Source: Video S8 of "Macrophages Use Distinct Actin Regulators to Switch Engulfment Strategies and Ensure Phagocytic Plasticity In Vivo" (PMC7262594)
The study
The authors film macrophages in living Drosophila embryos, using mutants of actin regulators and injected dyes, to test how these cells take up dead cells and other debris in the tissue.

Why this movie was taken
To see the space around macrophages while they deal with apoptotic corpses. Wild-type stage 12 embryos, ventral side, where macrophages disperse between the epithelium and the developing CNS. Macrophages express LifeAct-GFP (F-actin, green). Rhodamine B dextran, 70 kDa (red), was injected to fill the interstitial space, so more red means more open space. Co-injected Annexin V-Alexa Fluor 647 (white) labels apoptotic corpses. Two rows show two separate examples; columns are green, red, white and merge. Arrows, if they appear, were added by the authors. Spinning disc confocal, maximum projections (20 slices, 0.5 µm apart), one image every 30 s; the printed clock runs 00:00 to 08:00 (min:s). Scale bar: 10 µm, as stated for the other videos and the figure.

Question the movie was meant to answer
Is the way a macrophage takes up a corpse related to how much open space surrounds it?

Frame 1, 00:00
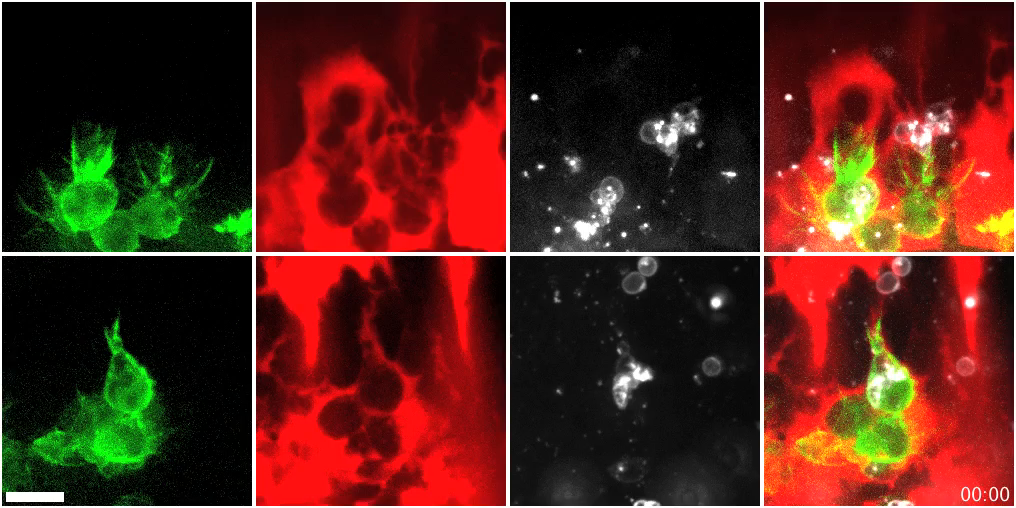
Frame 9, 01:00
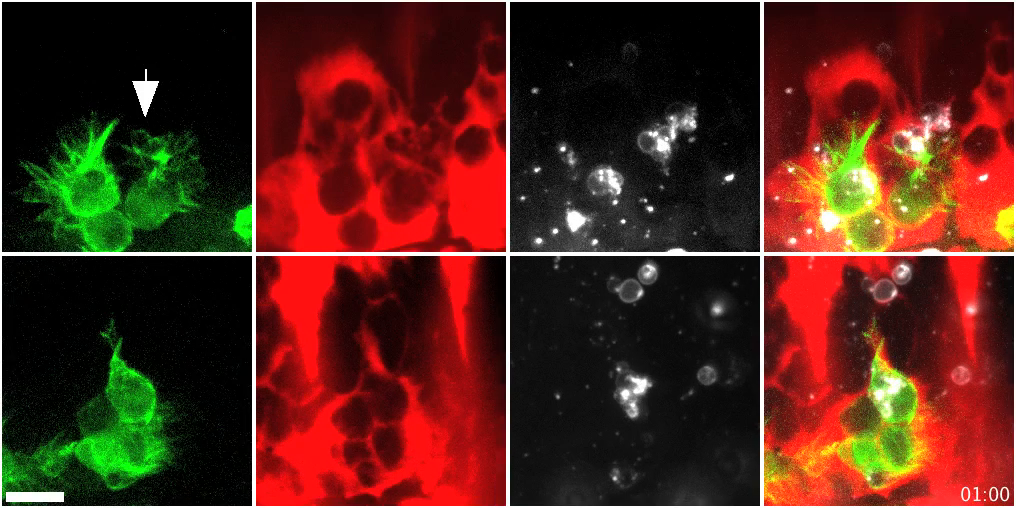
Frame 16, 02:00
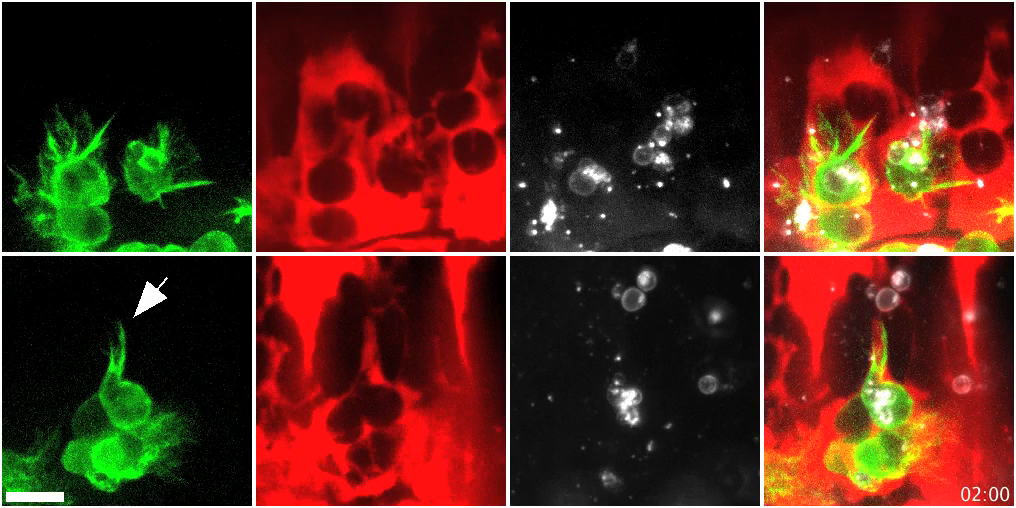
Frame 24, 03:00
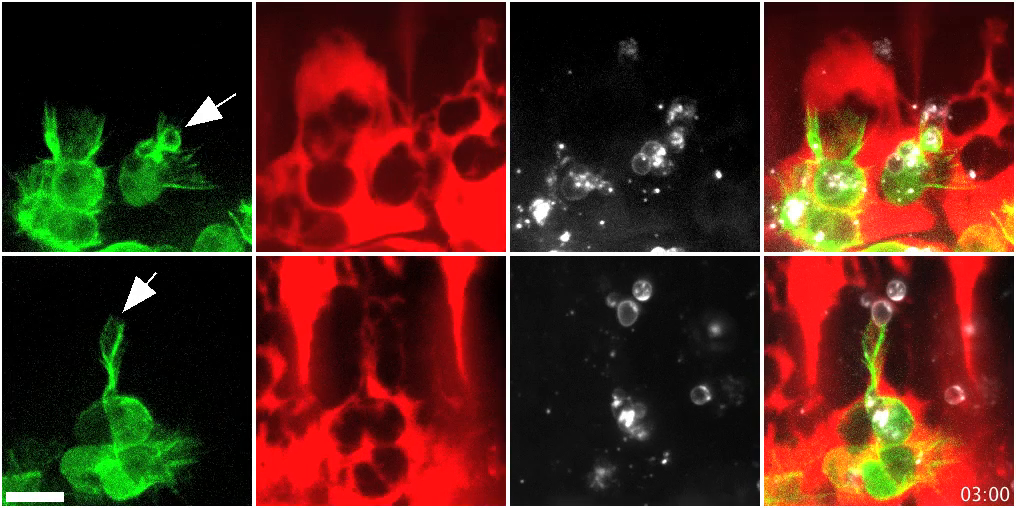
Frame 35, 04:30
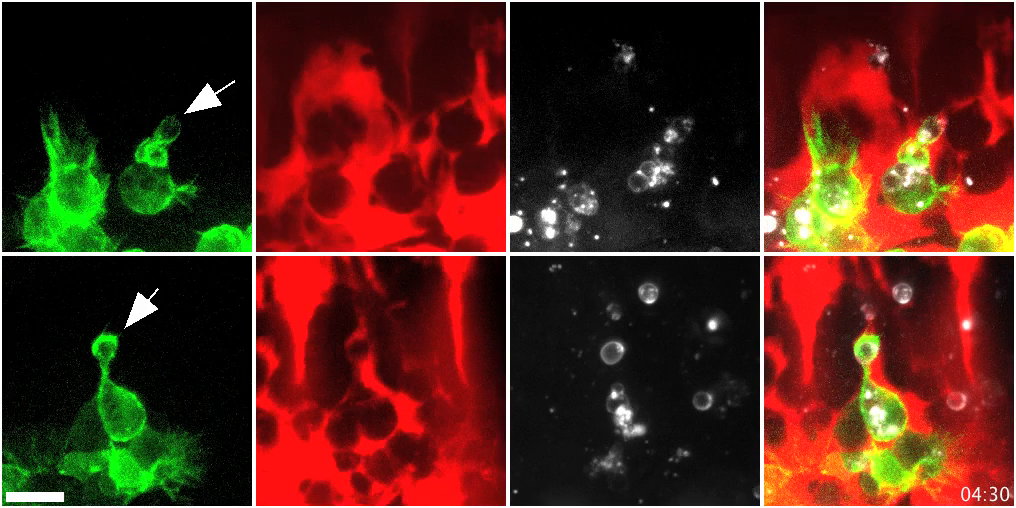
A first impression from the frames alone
The 'filopodium-like' process is two-stranded and split at its tip before it holds the corpse, so it may be a narrow folded sheet or preformed open cup. Seen: from frame 13 to 26 the process shows two roughly parallel actin strands, open or flared at the tip, several micrometres wide in all. The gap at the tip then becomes the ring around the corpse by frame 31. Known: a single filopodium is far narrower. Inference: this may be a lamella confined to the seam with actin-rich edges, a tube, or paired filopodia that zip around the target. If so, confinement might reshape a lamella rather than select a separate filopodial programme.

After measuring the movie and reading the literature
Scavenging "finger" is forked before touching corpse
In the one fly macrophage measured, squeezed into a narrow tissue gap, the long "finger" that fetches a dead cell showed two or more actin strands about 2 µm apart in all four images before the ring formed, three of them before it overlapped the corpse, but whether a sheet joins the strands remains unproven.

What is missing comes first. No z-sections, membrane marker or nucleator image exists for the stage in question, so whether the process is a sheet, a tube or paired filopodia cannot be settled here. My one test for material between the strands was mixed.

Macrophages in the early fly embryo are said to fetch out-of-reach corpses with a finger-like filopod when there is little open space. The lower example is the paper's showcase (Fig 4G). In this one cell, 4 of 4 distinct images before the ring show at least two strands 1.3-2.4 µm apart. In 3 of those the tip is still about 4.5, 2.6 and 1.9 µm short of the corpse in projection. By frame 28 a ring surrounds the corpse on a single stalk, slightly earlier than the first reader wrote. The fork is not permanent: frame 5 shows one spike, and the strands change number and length at each step. That the gap becomes the ring is inferred.

Against webbing: frame 20 showed no excess actin between the strands, one of four separate-spike pairs scored as high as the process, and an obvious lamellipod veil scored lower than it. For webbing: frames 13, 16 and 24 exceeded the summed strand tails by 20-26% of strand brightness, against about zero in three of four spike pairs. Dextran was brightest mid-gap in only 6 of 11 profiles and decides nothing.

Repetition is thin. In Video S5 a second cell's tip opens into a Y and closes to a ring, but red corpse signal is already in the Y, so it may follow contact. Thus no other movie demonstrates a fork before contact.

The wider idea, that confinement reshapes a lamella rather than selecting a separate programme, is untested by this movie. The paper's own data cut both ways: even Arp2/3 localizes to wild-type filopodial protrusions (Fig S1D), yet such processes increase without scar or arp3 and vanish in dia; FP4mito cells.

The paper draws a cup-tipped finger (Fig 3E), defines the class as 'devoid of all lamellipod' and keeps an ambiguous class. I found no mention of the early forked stage. A filopodium-then-lamella capture is reported for bacteria on surfaces (PMC3791455, abstract only). What is left as new is small: one event in one cell whose showcase still shows the later single-stalk stage.

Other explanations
1. Two or three separate filopodia in one channel, with no web. For: changing number and length of strands (f5 single, f16 unequal, f20 extra), no gap excess at f20, and a dim unresolved filament could supply the excess elsewhere. Against: excess at f13, f16 and f24 over 3 of 4 spike controls. About 40%.
2. Tube or cup wall seen edge-on. For: it resembles the f24 loop and the later ring. Against: nothing decisive; dextran cannot place it in a projection. A variant of the best explanation, not separable here.
3. Strands around a small earlier piece of debris. For: Annexin puncta on or beside the left strand at f13, f16 and f20. Against: two strands continue where there is no Annexin peak (f13 y78-94, f24). Under 10%.
4. Projection, repeated frames or motion doubling. Against: repeats removed and separation varies between real steps. For: stacked and coplanar strands look the same in a projection. Under 5% as the whole explanation.

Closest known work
Nearest and only paper opened: PMC7262594, the source. Same: this event, a cup on a stalk, and all three nucleators at such protrusions. Different: it does not describe the strands or the fork before overlap; that is all that remains as new. Abstract or search opening only, not opened: PMC3791455, macrophage filopodia hold E. coli and then a lamellipodium protrudes, so a mixed capture but with the lamella after contact and on a surface; PMC9674339, microglial branches engulf neurons, microtubule-based; PMC7612538, Drosophila efferocytosis tracking, with protrusion shape not addressed in the opening seen. Four searches of openly licensed abstracts cannot establish absence.

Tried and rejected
Dextran across the gap as a membrane test: red was highest mid-gap in 6 of 11 pre-ring profiles and lower than one or both strands in 5 of 11. At f16 y92-103 the left strand sat on the brighter dextran rather than at the channel edge. This is mixed, so my earlier statements that dextran fills the gap and that strands line the channel edges are withdrawn. Gap-fill as a lamella score: rejected as a calibrated measure, because f20 gave no excess, one spike pair gave 0.30 and the true veil only 0.05-0.10. Slit movie as a second confined setting: too coarse to resolve two strands. Not run: gap-fill on f1, f9 and the Video S5 fork, and tip-to-corpse distance in Video S5; the call allowance was nearly spent.

